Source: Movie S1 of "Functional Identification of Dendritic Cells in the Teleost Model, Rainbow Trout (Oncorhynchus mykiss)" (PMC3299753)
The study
The authors culture cells from trout blood-forming tissue (head kidney, anterior trunk kidney and spleen) for one to several weeks, and ask whether the non-adherent cells that appear, which they call tDCs, correspond to mammalian dendritic cells in form, behaviour and function.

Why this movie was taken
It is part of the basic description of the living cultured cells. It is a single transmitted-light view, apparently phase contrast, from an inverted microscope. No TLR-ligand treatment is mentioned. No fluorescent marker is mentioned, so the yellow-green tint reports nothing specific. The field is mixed: the caption identifies bright, refractile cells as tDCs and flatter cells near the centre as macrophages, which are adherent. Other cells and clumps are not identified. The methods give one image per minute over two hours, but the file has 299 frames, so the real time per video frame is uncertain. No clock or scale bar is shown; the age of the culture is not stated.

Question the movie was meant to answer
Do the two kinds of cell change shape or position over time, and if so, how do they compare?

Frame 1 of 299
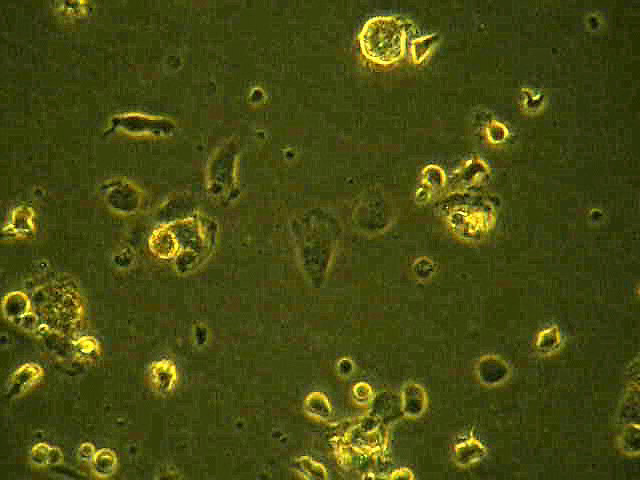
Trout head kidney and spleen do the blood-forming work that bone marrow does in mammals, and their progenitors have here given rise to a mixed myeloid culture. Macrophages grip the substrate through adhesions and spread into thin sheets, a form suited to staying put and engulfing material. Mammalian dendritic cells instead hold on weakly and keep remodelling their cortical actin into veils and processes, which helps them sample their surroundings, migrate and touch T cells. The movie asks whether trout tDCs share that restlessness, with the macrophages as neighbours under identical conditions.

At the outset the two forms are already distinct. The central macrophages, one tapered and one rounder, lie so flat and granular that they barely shift the phase of the light. The tDCs stand taller and so refract strongly; several are angular or carry short spikes, such as the one with fine projections near the lower clump, suggesting active protrusion, though a single frame cannot show movement. Smooth round cells could be resting tDCs, lymphocytes or other leukocytes, and small dark bodies may be dying cells or fragments. Some refractile cells sit against granular clumps, where contact, clustering and uptake cannot yet be told apart.

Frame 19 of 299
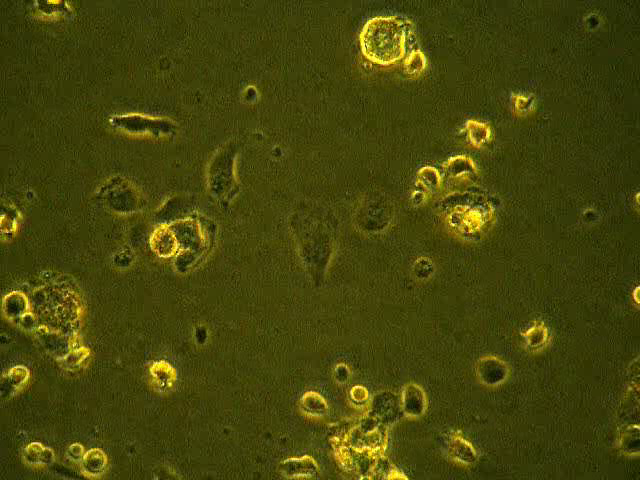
The tDCs are remodelling their surfaces while the macrophages hold their ground, which supports the active protrusion suspected earlier. Near the upper right clump, one tDC first has a thin, dim veil on one side. The veil gathers into a bent arm, and the body shifts toward it and becomes angular, a sequence expected if actin assembly pushes out the membrane and myosin contraction then draws the cell after it. The tDC beside the large round cell withdraws its pointed end and rounds up against that neighbour, while the spiky one near the lower clump replaces its projections with a longer body and a faint fringe.

The two central macrophages keep their outlines and positions, as firm adhesions would allow. They also show that the field itself is steady, yet several smooth round cells and small dark bodies slide the same way without changing shape, probably carried by medium flow. Shape change is therefore better evidence of tDC activity than displacement, part of which may be passive.

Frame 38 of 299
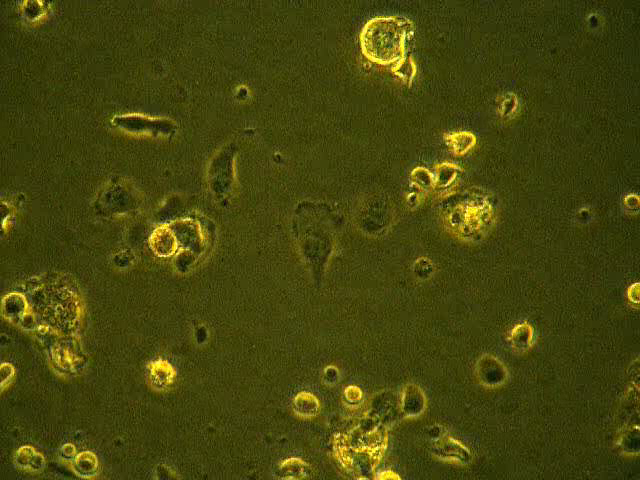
The tDCs are cycling between retraction and fresh protrusion, and they do so one cell at a time. Near the upper right clump, the angular tDC first rounds up, then pushes out a new point on the side toward which it is shifting. That order fits cortical contraction followed by renewed actin assembly at one pole. The arched tDC below it closes into a teardrop against its neighbour, while the one beside the large round cell stretches along that cell and draws out a pointed tail, so contact does not halt remodelling. Smooth cells and dark bodies keep drifting the same way, but some tDCs travel about twice as far, so probably not all their movement is passive.

The tapered macrophage stays anchored, yet its broad end gains a distinct scalloped rim, probably membrane ruffling. This refines the earlier note: macrophages hold position, but their edges are not inert.

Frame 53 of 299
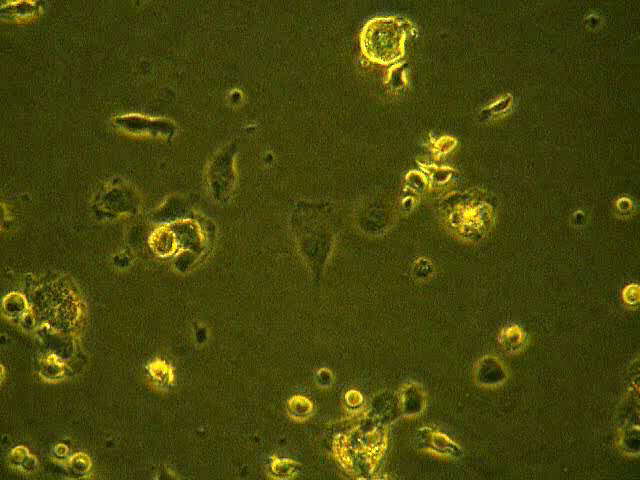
The tDCs have moved from blunt, single-pole protrusion to thin, branching processes, the form in which mammalian dendritic cells probe neighbours and collect antigen. Near the upper right clump, the angular tDC first becomes lobed on its leading side, then splays into several fine spikes, probably bundled actin or the folded edges of veils. Below it, a pointed process grows across the gap between the teardrop tDC and its neighbour; the teardrop cell probably sends it out, although the contact hides its base. A tDC farther out stretches into a spindle, slowly at first and then more clearly, while the one below right of the clump loses its spikes and rounds up. The tDC under the large round cell withdraws its tail but keeps a narrow contact.

The tapered macrophage exchanges its scalloped rim for a straighter edge with pointed corners, without moving its tip. This suggests tension between anchored points, and supports edge remodelling without travel. Smooth bodies still drift together, but none changes shape in this way.

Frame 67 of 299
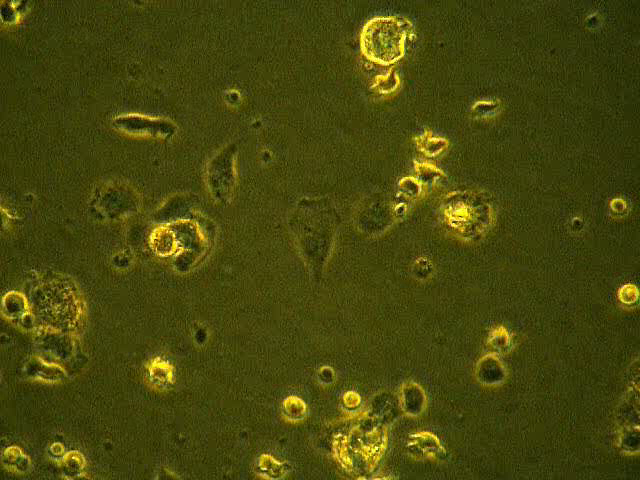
The tDCs are now filling earlier processes with cell body and pulling long shapes back in, the expected alternation of actin-driven extension and actomyosin contraction. Near the upper right clump, the process spanning the gap thickens and becomes continuous with the teardrop tDC, which gathers behind it into a wedge, while the arched neighbour comes away without it. The process therefore most likely belongs to the teardrop cell, which is advancing along it. The tDC above keeps its spikes on the leading side as its body follows, and the outlying spindle shortens into a crescent. Another tDC, farther below, grows a point and comes up against a dim cell. These tDCs again travel about twice as far as the drifting smooth cells, though the shared direction leaves passive drift mixed in.

The tapered macrophage regains a wavy, broader rim over a fixed tip. The rounder one gains a clearer margin toward the approaching small round cell, perhaps a thin lamella; uptake is not visible.

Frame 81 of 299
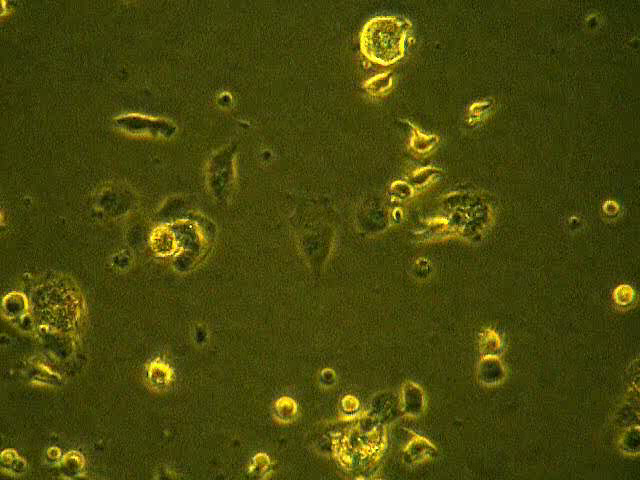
A refractile body at the upper right clump is spreading out of it, probably a tDC that had been lying against a flat, granular cell. The compact bright mass first points toward the macrophages, then fans into fine strands and stretches well past the clump's edge. The granular part stays anchored, its dark granules uncovered as the mass moves off. This favours reversible contact over uptake, although the granular cell could itself be extending a folded veil.

Nearby, the spiky tDC replaces several short spikes with one long, thin process on its leading side. Most of that growth comes late in the interval, as if actin assembly had become focused at a single site. The wedge-shaped neighbour narrows into a leaf, and the tDC by the lower clump becomes triangular with a fine point.

The tapered macrophage keeps its place while its broad rim becomes fainter, perhaps by thinning. A small oval body now lies beside the rounder macrophage, but no engulfment is visible.

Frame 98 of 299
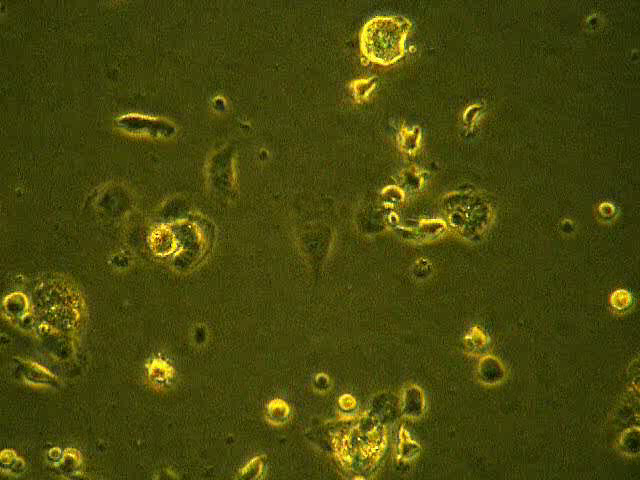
The tDC emerging from the upper right clump is now bridging two contacts. Its frayed front first gathers into a curved process, then straightens across the gap to the small oval body beside the rounder macrophage, while its rear still touches the granular cell. A distinct cell body now lies behind the process, making a mere veil of the granular cell less likely. Front extension with delayed rear release would explain the stretching, but any exchange between the cells cannot be seen.

Above it, the spiky tDC keeps its long process for much of the interval, then pulls it in and becomes squarish with short points. The leaf-shaped tDC loses its smooth outline and puts out short, fine projections, so neighbours remain out of step. Another tDC, lower on that side, moves partly off a dark round cell that stays put, so contact is loosening there, by crawling or by flow peeling it away. The macrophages remain anchored.

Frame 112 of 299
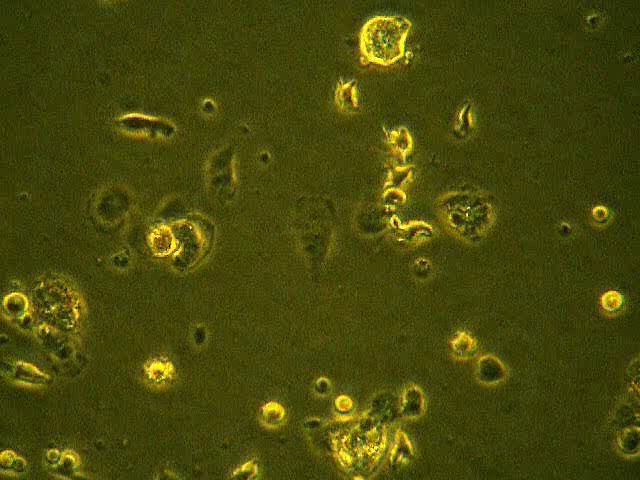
The bridging tDC has let go at the rear, completing the crawl suggested by its stretched form. Its back end draws away from the granular cell, slowly at first, and a clear gap opens late in the interval as the body shortens and arches. The front stays against the small oval body beside the rounder macrophage, so contraction toward a held front, probably by actomyosin, explains this better than drift. The granular cell remains whole and anchored, further evidence for reversible contact rather than uptake.

Above it, the spiky tDC and its leaf-shaped neighbour close their gap, with a fine strand between them midway, and now form a loose chain with the tDC below. The strand could be an exploratory process, though its owner is unclear. The lower tDC separates fully from the stationary dark round cell, moving about twice as far as the drifting smooth cells.

The tapered macrophage stays put, but its narrow tip becomes fainter and blunter, perhaps retracting or thinning; earlier only the broad rim changed.

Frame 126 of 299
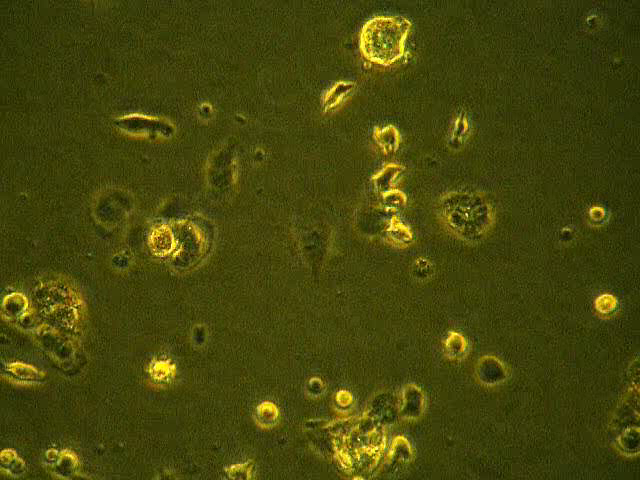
The tDC that freed itself from the granular cell is finishing its crawl cycle. Its body shortens steadily from an arch to a compact wedge against the rounder macrophage, while its front stays in place, as expected if actomyosin contraction gathers the cell toward its remaining adhesion. The small oval body at that front can no longer be told apart from it, so it may be closely pressed, taken up, or part of the tDC all along.

The chain above is rearranging. The spiky tDC withdraws its long spike and moves away from its neighbour, while the leaf-shaped tDC folds into a chevron whose thin edge reaches down to the next tDC. These contacts therefore look brief. Beneath the large round cell, another tDC stretches into a spindle, while the one by the lower clump rounds its point into a hood.

The tapered macrophage stays anchored, and its narrow tip is distinct again, so the fading I noted was not lasting retraction.

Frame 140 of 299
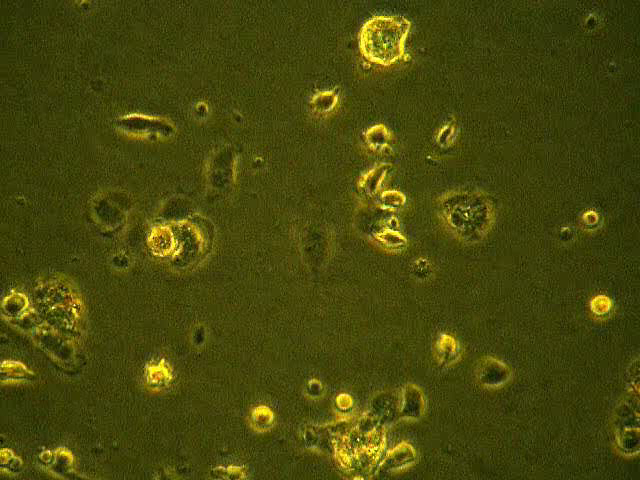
The tDCs keep trading one protrusion for another, and the one against the rounder macrophage now clarifies its earlier contact. It first draws up a narrow point toward the crescent-shaped tDC above, then the point breaks into a gap and the body flattens into a lens. A small oval body is left between the two cells. If this is the body that disappeared earlier, lasting uptake is unlikely and close pressing fits better, although a pinched-off piece of the tDC could look the same.

Up the chain, the top tDC, which earlier bore the long spike, extends a fine strand toward its neighbour, then replaces it with a short fringe, while the chevron opens into a folded leaf and shifts sideways. Apart from the chain, the tDC that left the large round cell sprouts short points, then gathers into an oval.

The granular cell keeps its rounded-triangular outline and its granules do not move. The tapered macrophage changes more: the thin sheet at its broad end, already faint, is almost undetectable by the end, leaving mainly the granular body and a fainter tip. It has probably retracted this sheet or thinned it beyond detection, while the body stays where it was.

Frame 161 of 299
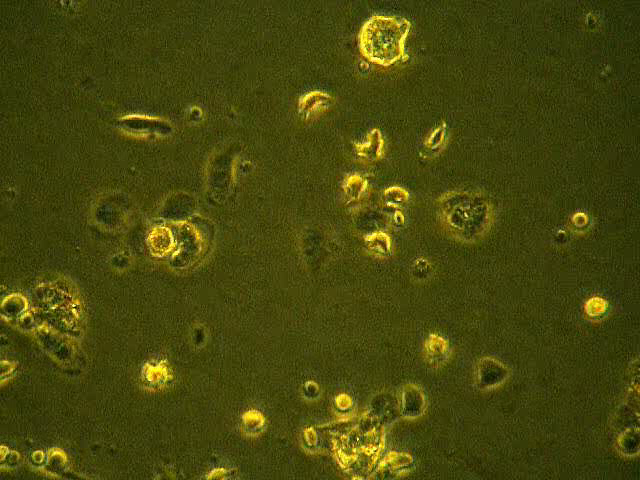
The tDC against the rounder macrophage is resuming its crawl, and its departure clarifies the contact. It tilts from a lens into a wedge, frays along its leading side, then folds into a chevron as it shifts away. The small oval body stays beside the macrophage, separate and now clearer, so it was not lastingly engulfed; whether it is a small cell or a shed fragment remains open.

The chain is loosening unevenly. The leaf-shaped tDC pulls its body together ahead of a thin rear strand, which then shortens, consistent with contraction and delayed tail release. The crescent-shaped tDC hardly moves, probably because it adheres more firmly, which argues against flow carrying all of them. The top tDC grows tall, then late in the interval sends a jagged arm sideways, while the tDC that left the large round cell exchanges its points for an arch.

The tapered macrophage stays anchored but gains a faint extension on the side facing the rounder one, probably a thin lamella. Its flank can therefore remodel too, but much more modestly than a tDC.

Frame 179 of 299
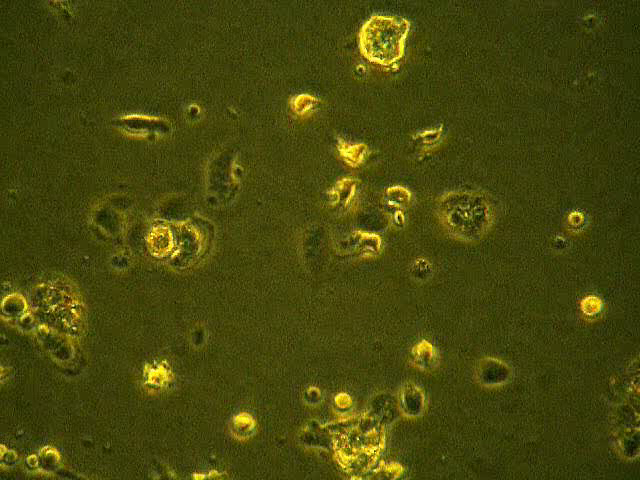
The tDC leaving the rounder macrophage rounds up first, then spreads a dim, curved veil into the gap toward the tapered macrophage. The veil appears abruptly about midway through the interval and widens while the refractile body arches behind it. This is the clearest veil so far, probably a thin actin-driven sheet. It stays continuous with the tDC, so a macrophage lamella is less likely, and a narrow gap still seems to separate it from the tapered cell.

The top tDC of the chain draws its tall part into its body as it moves toward its jagged arm, then grows a fine spike that shortens again, as probing processes often do. The leaf-shaped tDC below splits into a V and puts out blunt lobes. These two outpace the smooth drifting cells, whereas the crescent-shaped tDC and small oval body hardly move.

Both macrophages stay anchored. The dark cell that a tDC touched and left earlier slowly relaxes from triangular to oval without leaving its place, so shape change is not exclusive to tDCs.

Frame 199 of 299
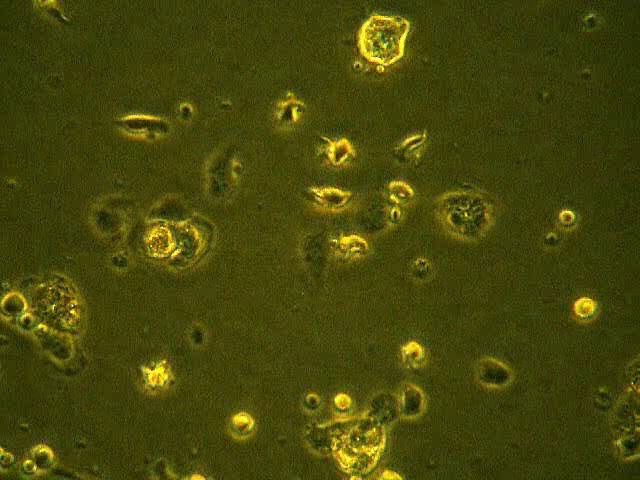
The tDC beside the tapered macrophage turns its veil into forward movement. The dim sheet first gains a distinct rim, then curls into a closed oval and finally shortens as the refractile body moves into its place. The leading edge advances much less than the rear, so the likely mechanism is a veil that folds and holds while actomyosin draws the body after it. Its front now lies almost against the macrophage, but attachment or exchange cannot be judged.

Just above, the V-shaped tDC gathers itself together, then steadily stretches into a spindle about a quarter turn from its former axis. Its pointed front advances while its rear shifts little, suggesting a newly chosen protrusion site rather than drift. The top tDC regrows a fine spike late in the interval, whereas the tDC that left the large round cell folds into a chevron, then becomes star-like with a small knob.

The rounder macrophage stays anchored, but the granular body of the tapered one begins to creep toward its narrow tip, by about a twentieth of the cell's length. The crescent-shaped tDC also holds its place while rounding up, so weak travel does not mean a still surface.

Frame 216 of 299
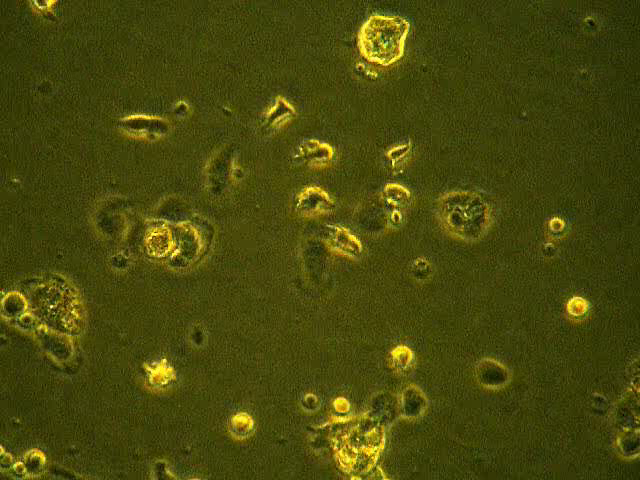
The leading tDCs are choosing new fronts, each probably concentrating actin assembly at one edge and pulling its body after it by contraction. The tDC beside the tapered macrophage first compacts, then late in the interval stretches diagonally and sends ragged projections along the macrophage's broad end. It seems to be turning along its neighbour instead of advancing onto it.

The top tDC of the chain replaces its single spike with forked strands and then a lobed, frayed front. Its rounded body follows closely, but travels only about as far as the fastest drifting smooth cell and twice as far as a slower one. The spindle below frays at its leading end and gathers into a dome, while the tDC that left the large round cell becomes triangular. A tDC behind them condenses and late in the interval puts out a short process toward two bright granules that were already beside it, probably debris or shed membrane.

The tapered macrophage is turning its old tip into a front. A faint rounded margin, probably a new lamella, emerges around the narrow end, and the granular body follows a little farther in that direction, so the cell is starting to creep.

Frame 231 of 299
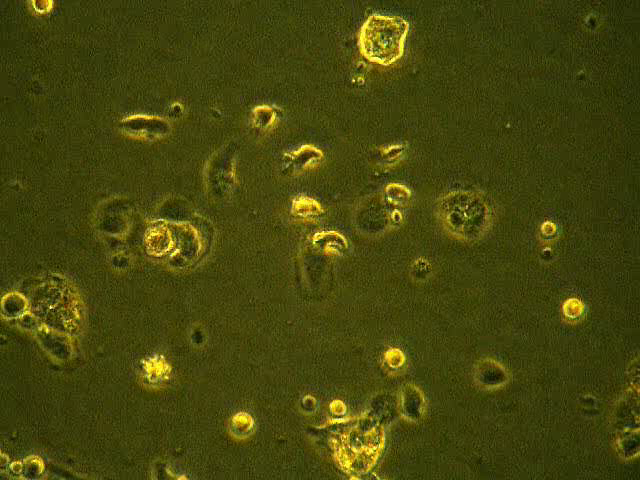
The tDC beside the tapered macrophage now arches across that cell's broad end, so my reading that it was turning along its neighbour instead of advancing onto it was premature. It first spreads a thin, ragged fan toward the macrophage. The fan then shortens while the body swings and curls into a hood, probably as contraction gathers the cell over a held front. Overlap does not prove engagement. The macrophage does not recoil sharply, but it keeps creeping the other way: the margin around its narrow tip becomes a continuous rim and edges outward, and the granular body follows.

The tDC that left the large round cell rounds up quickly, and a small flap on its trailing side shrinks more slowly, again suggesting delayed rear release. The top tDC smooths into an arch, then regrows a fringed foot on its leading side. The dome-shaped cell compacts. Behind them, another tDC withdraws its short process early and later spreads a dim veil, while the bright granules stay outside it, so the contact left them behind and they were not taken up.

A small body that had been resting against a flat, dim cell becomes indistinguishable from it; overlap or uptake could explain this.

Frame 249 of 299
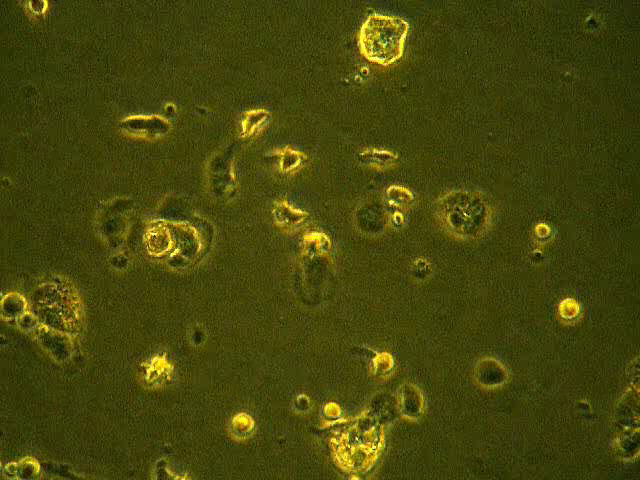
The tDC overlapping the tapered macrophage is shifting its body over the macrophage's former broad end. The hood first curls in, then closes into a compact, lobed mass centred there, probably through cortical contraction. The macrophage shows no sudden recoil, but the margin at its former tip becomes clearer and edges outward with the granular body behind it, supporting a slowly advancing lamella. Uptake or exchange remains unproven.

In the chain, the dome-shaped tDC frays early into spikes on its leading side and follows them as a ragged wedge. The top tDC loses its fringed foot, becomes triangular, then puts out a fine point. The tDC that left the large round cell elongates until its foot meets the tip of a flat, dim cell.

Above the lower clump, the tDC that had left the dark round cell, and had since rounded up until it looked like the smooth cells, acquires a thin, curved process about midway, which lengthens while the cell outpaces other drifting bodies. If the process is its own and not a snagged strand, this cell is leaving a rounded state, so a smooth outline alone does not mark a passive cell.

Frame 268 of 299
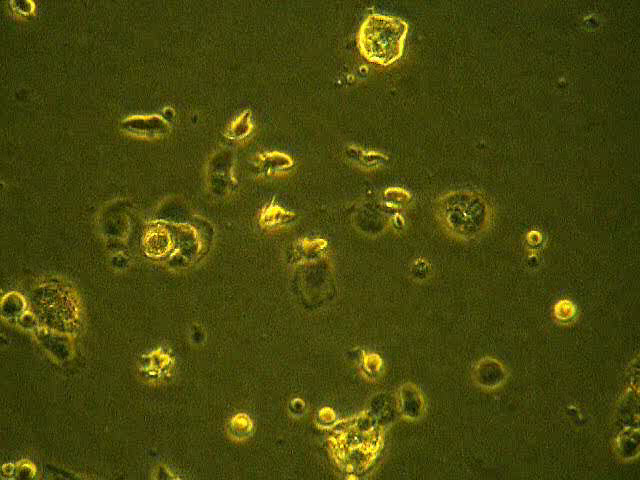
The tDC overlapping the tapered macrophage is opening out again: its compact mass holds at first, then spreads a dim, ragged fan on the leading side while the refractile body flattens and tilts behind it. Renewed actin assembly at one edge after cortical contraction would explain this, so the contact has not fixed its shape. Beneath it, the macrophage's margin at the former narrow tip squares off, broadens and advances slightly, strengthening the case for a leading lamella at that end.

In the chain, the top tDC extends a strand, then fills it with cell body and becomes a fringed arch. The ragged wedge gathers into a triangle before raising fine spikes. The tDC that left the large round cell releases the dim cell, whose tip rounds back, so that contact was brief.

Above the lower clump, the round cell advances toward its process, whose far end stays nearly still while the span shortens. That favours the process being the cell's own, anchored and contracting, over a snagged strand.

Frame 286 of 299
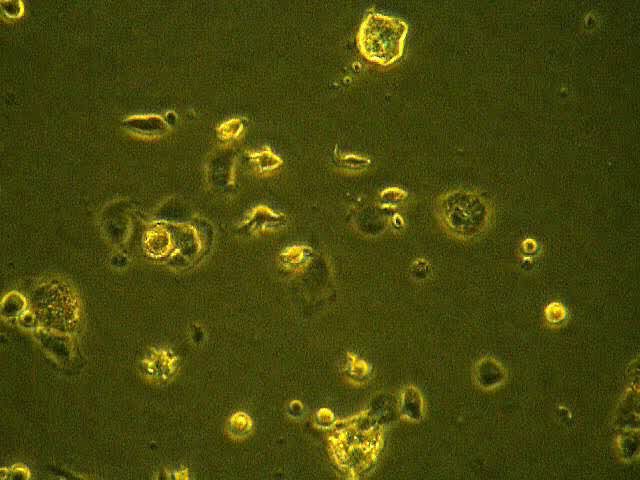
The tDC that overlapped the tapered macrophage is sliding toward that cell's edge. It first flattens, then arches into a hood and tilts, and late in the interval rounds up at one corner of the macrophage. Protrusion toward that side followed by cortical contraction would explain this. The uncovered macrophage shows no visible damage, so the contact looks reversible. Its margin at the former narrow tip becomes ragged and fainter but still reaches a little farther out, while the end now emerging from under the tDC is the narrower one. The lamella is therefore probably thinning as it spreads.

In the chain, the ragged wedge replaces its upright spikes with a dim, low foot, then arches between two spread ends. The top tDC grows a ragged, pointed front, while a tDC behind it smooths into a spindle before raising a fine, curved process.

Above the lower clump, the formerly round cell draws up to the nearly fixed end of its process and becomes lobed, further evidence for a tDC leaving a rounded state.

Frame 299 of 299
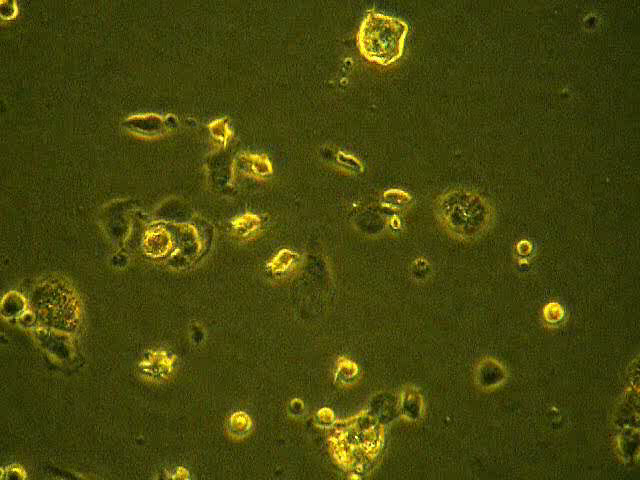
The tDC has crawled off the tapered macrophage, confirming that their contact was reversible. Its body clears the macrophage first, then it pushes out short points on the side away from it and becomes angular, consistent with actin assembly at a new front. The uncovered macrophage is intact and has reversed its taper: its former broad end trails as a narrow point, while a faint, rounded sheet spreads from the former tip. It has crept about a third of its length toward that side.

The tDC ahead draws in both spread ends and compacts, while the spindle behind gradually shortens its fine process, then spreads a dim veil on the same side. One cell can therefore probably switch from a spike to a sheet at a single front. The cell above the lower clump rounds up again but keeps a thin point.

Over the whole movie, tDCs repeatedly remodelled, crawled and made brief contacts, whereas the rounder macrophage held its place and the tapered one slowly swapped its front and rear. The tDC behaviour resembles that of mammalian dendritic cells, but does not show antigen uptake or T-cell activation.

